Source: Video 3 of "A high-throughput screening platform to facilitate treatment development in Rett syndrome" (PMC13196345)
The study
The authors differentiate astrocytes from human stem cells with or without MECP2 mutations that cause Rett syndrome, screen drugs and siRNAs for effects on mitochondrial membrane potential, and follow up selected candidates with other assays.

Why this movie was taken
It belongs to a set of live calcium recordings from wild-type astrocytes, MECP2-mutant astrocytes, and mutant astrocytes transfected with siRNA against LRRC17, a gene encoding a secreted protein. The file has no caption; from its number it is probably mutant astrocytes given the pool of four LRRC17 siRNAs, but this is unsure. The mutation is also unsure (the figure legend says R294X, the text T158M). Cells were imaged three days after transfection, loaded with Fluo-4, a dye that brightens when cytosolic calcium rises. Single panel in false colour, apparently blue for low and red for high signal. The printed clock runs from 00:00 to 04:25, apparently min:s, or about 1 s per frame; the methods state one frame every 2 s. Scale bar 100 µm.

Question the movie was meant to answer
What spontaneous calcium activity do these astrocytes show, in how many cells, how often and how strongly?

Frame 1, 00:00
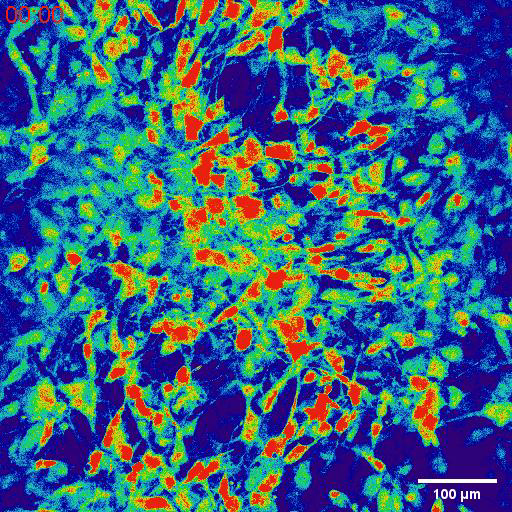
These human stem-cell-derived astrocytes form a dense, interwoven sheet of compact or spindle-shaped bodies and long thin processes that bridge a few cell-free gaps. They are probably MECP2 mutants in which siRNA has lowered LRRC17, a secreted protein, so knockdown could affect neighbouring cells as well as the transfected ones.

Astrocytes generally signal through calcium rather than action potentials. Transmitters or ATP acting on G-protein-coupled receptors generate IP3, which opens ER calcium channels; SERCA pumps then refill the store, and entry across the plasma membrane contributes. Rises typically last seconds to tens of seconds and can spread through gap junctions or released ATP. In other work, MECP2-mutant astrocytes showed abnormal ER calcium handling and spontaneous activity. With no stimulus described, the recording asks how much of this activity arises by itself.

At the start, Fluo-4 signal differs widely between neighbours: many somata reach the top of the display range, while others and most processes are much dimmer. Some bright cells may be caught mid-transient, but they may equally have higher resting calcium, more dye or thicker bodies, because Fluo-4 is not ratiometric. Only change over time can separate these, and further rises in the brightest cells may be hidden by display saturation.

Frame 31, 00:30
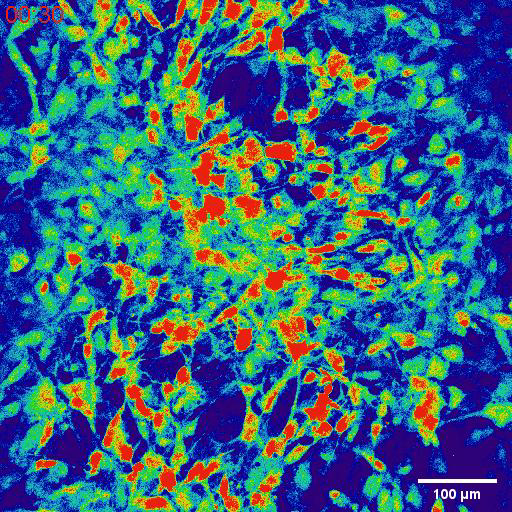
Calcium is changing in a scattered minority of astrocytes, while most hold a steady level. Most of the brightest somata stay at the top of the display for the whole interval, so their brightness more likely reflects dye load, thickness or sustained calcium than brief transients, although clipping could still hide oscillations.

The most active cell is a soma near the bottom edge, which is already oscillating: it saturates at about 00:07, clears by about 00:18, stays low for several seconds, and saturates again at 00:29 with an upstroke of only 2–4 s. Two transients about 22 s apart would fit IP3-driven ER release with fast SERCA refilling, perhaps supplemented by calcium entry.

Other cells mainly lose calcium. One beside the bright cluster in the lower right falls from saturation to a moderate level, an elongated cell to the right of centre fades, and a spindle-shaped cell below the cluster dims gradually. Such declines probably reflect SERCA and plasma-membrane pumps clearing calcium after rises that began before recording. Meanwhile one soma in the central cluster extends its saturated area. Steady neighbours argue against bleaching or focus drift as the main cause.

The responders are far apart and change in opposite directions, with no advancing front, so this looks like cell-autonomous activity rather than a wave passed through gap junctions or ATP.

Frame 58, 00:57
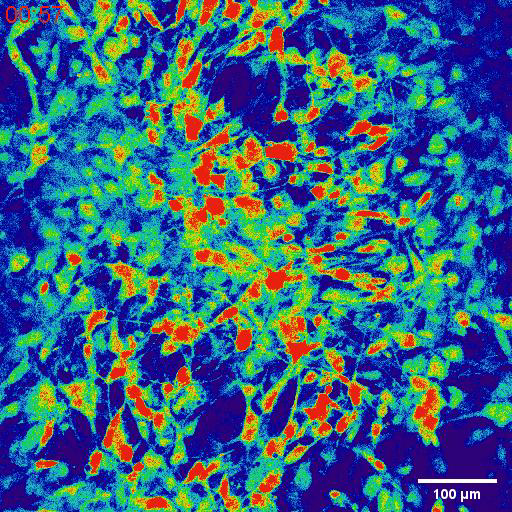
A scattered few astrocytes are completing or starting calcium transients, and at least two fire repeatedly. The cell beside the lower-right bright cluster, the one that dimmed earlier, climbs from moderate signal to saturation within about 10 s on the clock (twice that at the stated frame rate). It stays high, with its attached process brightening too, and has only begun to fade. A rise, clearance and second rise would fit IP3-driven ER release alternating with SERCA refilling, though calcium entry could also drive it.

The soma near the bottom edge is much faster: after its 00:29 peak it clears, fires again at 00:45, and is low once more by 00:57. Its short plateau and the other cell's long one show that neighbours in the same sheet balance release and pumping very differently.

A rounded soma toward the right margin clears steadily from about 00:30. A small cell by the right rim of the upper gap brightens from about 00:37 to 00:45 and is already decaying, and the elongated cell to the right of centre rises at about 00:50. The saturated central soma is just starting to shrink. These staggered events show no travelling front. Most cells hold steady, so the active fraction remains small.

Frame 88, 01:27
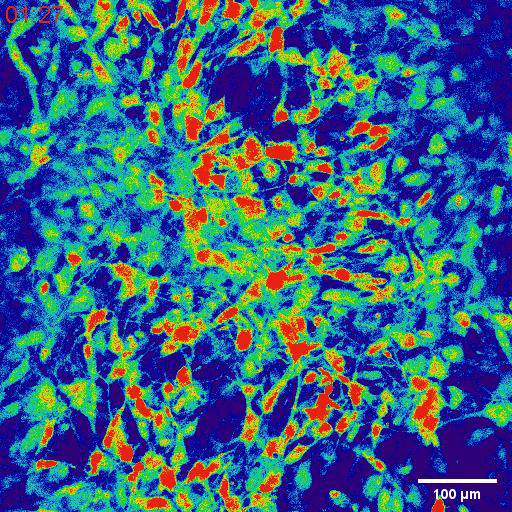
A central astrocyte clears calcium here: saturated at 00:57, its bright area contracts and then collapses over roughly 10–15 s on the clock, leaving moderate signal by about 01:20. Its soma loses signal while an adjoining bright cell does not, which fits pumping into the ER by SERCA and out across the plasma membrane better than bleaching or focus drift. That it falls so far means at least some saturated somata were in transient rather than simply thick or heavily dye-loaded. The rounded soma toward the right margin and a broad cell near the lower left also clear.

The soma near the bottom edge keeps oscillating, saturating at about 01:01, 01:15 and 01:28 and clearing almost completely between, so its 01:27 brightness is the newest of three spikes. Intervals of 13–14 s imply a very short refractory period after each presumed ER release. A different cell, on the bottom margin farther right, rises within about 6 s near 01:17 and is still high at 01:27. A cell at the top edge spikes at about 01:03, and a process descending into the upper gap flashes and fades soon after.

In the lower-right bright cluster, a slender process or narrow cell brightens at about 01:24. These events are far apart and staggered, with no advancing front, so they still look largely independent. Most astrocytes remain steady.

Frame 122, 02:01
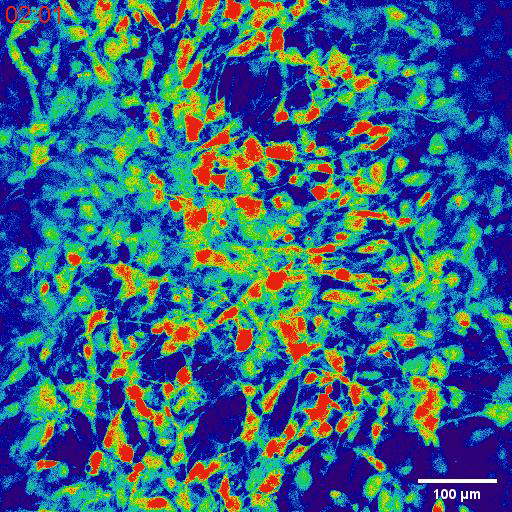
The soma near the bottom edge spikes twice more, at about 01:39 and 01:55, and by 02:01 is clearing again. So its moderate level now is a phase of a continuing oscillation rather than the end of an event. The cell on the bottom margin farther right behaves differently: it drains once from its 01:20 peak to a moderate level, as expected if SERCA and plasma-membrane pumps outlast a single source of calcium.

A cell beside the central gap, already partly bright, enlarges its saturated area over roughly 20–25 s on the clock and is still high, so release or entry probably continues to offset clearance. Nothing spreads from it across the sheet. An elongated cell to the right of centre rises gradually to a peak at about 01:52, with bright spikes continuing in the cell at its end, and a soma near the bottom on the right brightens over about 15 s from 01:46. The top-edge cell fires again at about 02:01.

Fine structure does not sharpen across the sheet as a whole, so a focus shift is not needed to explain these rises. Fast spikes, slow ramps and single discharges are running side by side in neighbouring parts of one culture. Most somata remain steady, and the activity stays sparse and asynchronous.

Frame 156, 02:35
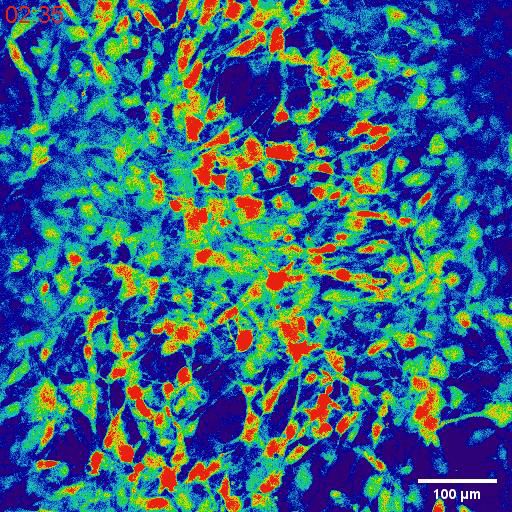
The long plateau in the astrocyte beside the lower-right cluster ends: after staying near saturation since about 00:39, its soma drains between about 02:00 and 02:18 and stays moderate until about 02:30, when it starts to recover. A plateau of some 80 s followed by clearance over 15–20 s suggests that a sustained source, perhaps calcium entry refilling and topping up the store, has paused.

The soma near the bottom edge spikes at about 02:20, clears, and spikes again at 02:36, so the bright soma at 02:35 is on a fresh upstroke. Its pause before the 02:20 spike was about 25 s, longer than most earlier intervals; the cycle is repetitive but not clock-like. The star-shaped cell at the centre remains saturated, as it has been from the first frame, and its arms show no convincing new rise.

A slender cell left of centre brightens within about 6 s at 02:14–02:20 and has largely faded by 02:35, a single brief event with a fast rise and slower decay. An elongated cell to the right of centre loses signal while the elongated one at the upper left lights up near 02:35. Such opposite changes fit separate release and clearance in each cell better than a focus change. Most astrocytes stay steady, and no front links these events.

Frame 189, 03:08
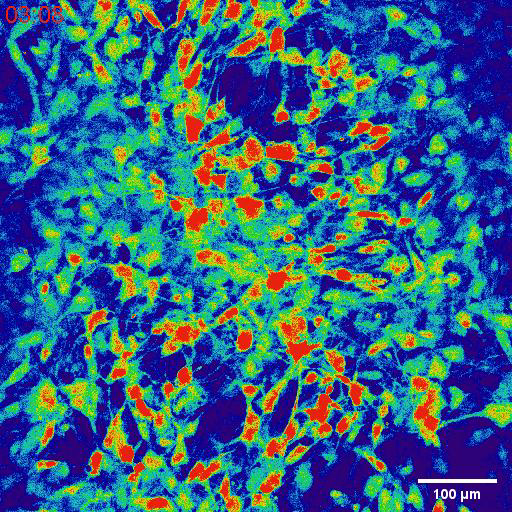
The astrocyte between the lower star-shaped cell and the lower-right cluster fires again after its rest. Its soma has been climbing slowly since about 02:30; at about 02:40 a thin process arching from it toward the star-shaped cell flashes for a few seconds, and by 02:45 the soma and its thick stem are saturated. The process flash therefore falls on the steep part of a somatic rise that had already begun, so the movie does not show calcium starting in the process. One process signal could have helped push the soma over threshold, but the same process flashes again at about 03:04 while the soma is already clipped, so it can also signal during a plateau. Overlapping cells make its ownership uncertain. A pear-shaped neighbour brightens with the soma at about 02:38–02:50; local coupling through gap junctions or ATP is possible, but no wider wave follows.

The soma near the bottom edge is not holding: its 02:36 spike is over within about 8 s, it stays low, fires at about 02:58 and has cleared again by 03:06. A cell in the upper left completes a single transient, peaking at about 02:40 and nearly gone by 03:08, while the elongated cell at the upper left edge fades. The central star-shaped cell stays clipped, which says only that its signal never fell into range. Most cells remain steady.

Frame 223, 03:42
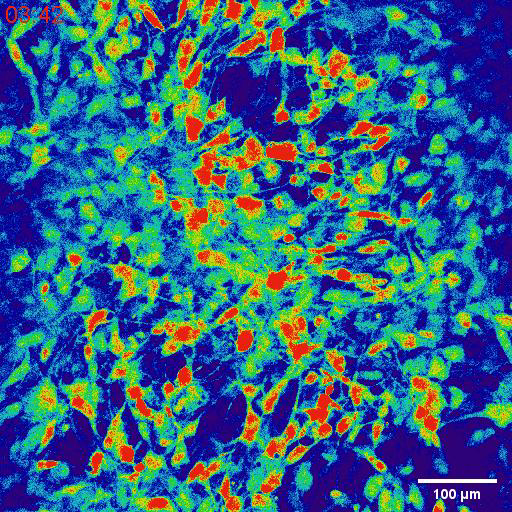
Clearance dominates in the astrocyte between the star-shaped cell below centre and the lower-right cluster. Its soma drops partly out of saturation by about 03:28, rebounds briefly near 03:36, and is lower again at 03:42. The wavering decline suggests that small further releases, or fluctuating entry, are slowing the work of SERCA and plasma-membrane pumps. No wave has followed it. A soma beside the upper end of the lower-left gap fades gradually over 20 s or so from about 03:08, while bright cells nearby stay unchanged, which again fits pumping better than focus drift.

The soma near the bottom edge meanwhile completes two more full cycles, saturating at about 03:12 and 03:29, and is at its lowest by 03:42. Its spikes end within about 8 s, so a single look at the interval's end would miss both.

A broad cell near the lower left, previously moderate, develops a saturated streak at about 03:17–03:28 and keeps it, and the elongated cell at the upper left edge rises sharply from about 03:33 to 03:40. Both are clear rises, perhaps confined store release or entry within large cells. The central star-shaped cell remains clipped, as it has been from the start, so its calcium could be sustained or simply its dye load high. Activity is still sparse and asynchronous.

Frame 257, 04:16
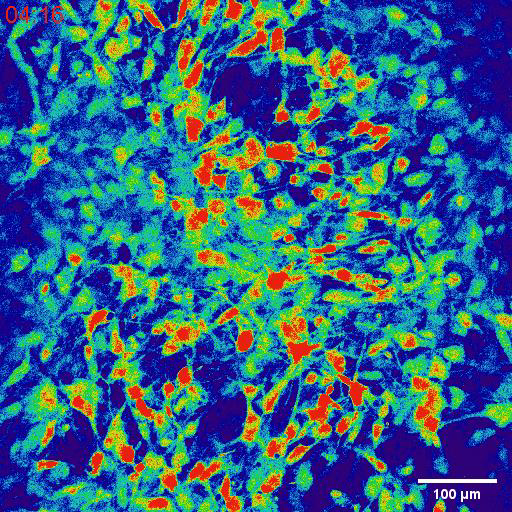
An astrocyte between the star-shaped cell below centre and the lower-right cluster fires again, about 90 s after its previous full rise. A partial hump at about 03:52 comes first and clears by 04:08; then the soma goes from moderate signal to saturation with its attached process by about 04:14, an upstroke of 4–6 s on the clock. Here soma and process rise too close together to order. The recurrence suggests its ER store had refilled through SERCA, and that this cell is prone to fire, though renewed calcium entry is also possible.

The soma near the bottom edge spikes three times, at about 03:49, 04:04 and 04:15, rather than holding a plateau. In the first, it goes from low signal to saturation in about 2–3 s and has largely cleared by 03:57, so release is fast and pumping takes most of each cycle. A thin process beside the gap below the star-shaped cell flickers repeatedly without an obvious soma rise, as confined process events would.

The upper-left elongated cell clears from its 03:40 peak to a low level by about 04:05, and the top-edge cell fires and decays around 03:53. Most cells stay steady and no wave appears, so activity remains sparse and asynchronous, with a few cells firing repeatedly on their own schedules.

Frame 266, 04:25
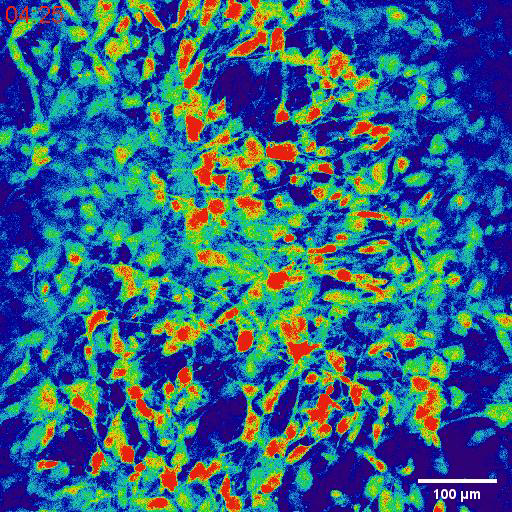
The repeat-firing astrocyte between the star-shaped cell and the lower-right cluster is already clearing calcium. Its soma starts to shrink back from full saturation by about 04:19, leaving a smaller saturated core at 04:25, a much shorter plateau than its earlier ones. At about 04:20 the fine process arching toward the star-shaped cell flashes for a few seconds and fades. This process also flashed on the soma's upstroke at 02:40 and on its plateau at 03:04, so it keeps no fixed order with the soma: local release along it is more likely than a regular spread in either direction. Overlapping cells leave its ownership unsure.

The soma near the bottom edge clears from its 04:15 spike by about 04:21 and is back at saturation by 04:25, only about 10 s after the last one. The central soma that cleared at about 01:15 has climbed back into saturation, so at least one slow cell also recovers. Most cells hold steady and no wave appears.

Over the recording, activity is sparse and asynchronous. Most active cells fire once, a few repeat, and the bottom-edge soma spikes about every 16 s on the clock, while plateaus elsewhere last up to about 80 s. Saturation hides true amplitudes, and only the matching wild-type and untreated mutant recordings could show whether LRRC17 knockdown shapes this pattern.

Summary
These human stem-cell-derived astrocytes, probably MECP2 mutants with LRRC17 knocked down, show sparse, unsynchronised calcium activity with very different tempos in neighbouring cells. Fluo-4 reports only cytosolic calcium; IP3-driven ER release followed by SERCA and plasma-membrane pumping is the likely mechanism, with calcium entry possible. Most cells hold steady. The clearest behaviour is an oscillator: a soma near the bottom edge spikes 16 times, rising in 2–4 s and clearing within about 10 s, at intervals of 11–25 s (mean about 16 s). The cell between the lower star-shaped cell and the lower-right cluster is slower, with full rises near 00:35, 02:42 and 04:12 and plateaus from about 80 s down to under 10 s. Other cells fire once and decay, or drain over minutes, like the central soma that clears near 01:15 and recovers by 04:25. No wave crosses the sheet.

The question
Partly answered. The astrocytes are spontaneously active. Of about 280 bright bodies, roughly a third show at least one rise by a lenient criterion and about a tenth by a stricter one, so the fraction depends on the threshold; clipped cells could hide more. Most active bodies show one event, about a tenth show three or more, and the fastest reaches about 3.6 per minute. Time intervals double, and rates halve, if frames were 2 s apart. Events are spread through the recording, and bodies more than about 25 µm apart show essentially no correlation on average. Signal falls only about 4%, with about 2 µm of slow drift and no general sharpening, so bleaching and focus do not explain the main events. Strength is not answered, because many transients reach the display ceiling and dye load is uncorrected. In earlier work on R294X astrocytes, 30% of mutant cells oscillated against 18% of wild-type, with somatic rates of 0.74 and 0.41 per minute (PMC5902163). Different criteria, and clipping here, prevent a direct comparison. An LRRC17 effect cannot be judged without matched, identified wild-type and untreated mutant recordings.

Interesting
The bottom-edge oscillator is repetitive but irregular, with occasional skipped-looking gaps near 25 s. This could reflect an IP3 release and store-refilling cycle with noisy triggering. Confidence is high for repetition, low for mechanism. Unclipped recordings with IP3-receptor block or calcium-free medium would test it.

In that cell the soma rises first on average, and its main process follows about 1 s later at roughly 40 µm and 1.6 s later at roughly 60 µm, with a shrinking signal. Calcium probably starts near the soma and spreads outward, weakening as it goes. Confidence is moderate, because the soma clips and the lags are close to the frame interval. Faster unclipped imaging would settle this.

The arched process near the slower repeat firer flashes on the soma's upstroke (02:40), plateau (03:04) and early decline (04:20). It may hold its own release site, independent of the soma, or belong to another cell. Confidence is low because cells overlap; sparse membrane-targeted GCaMP would distinguish these.

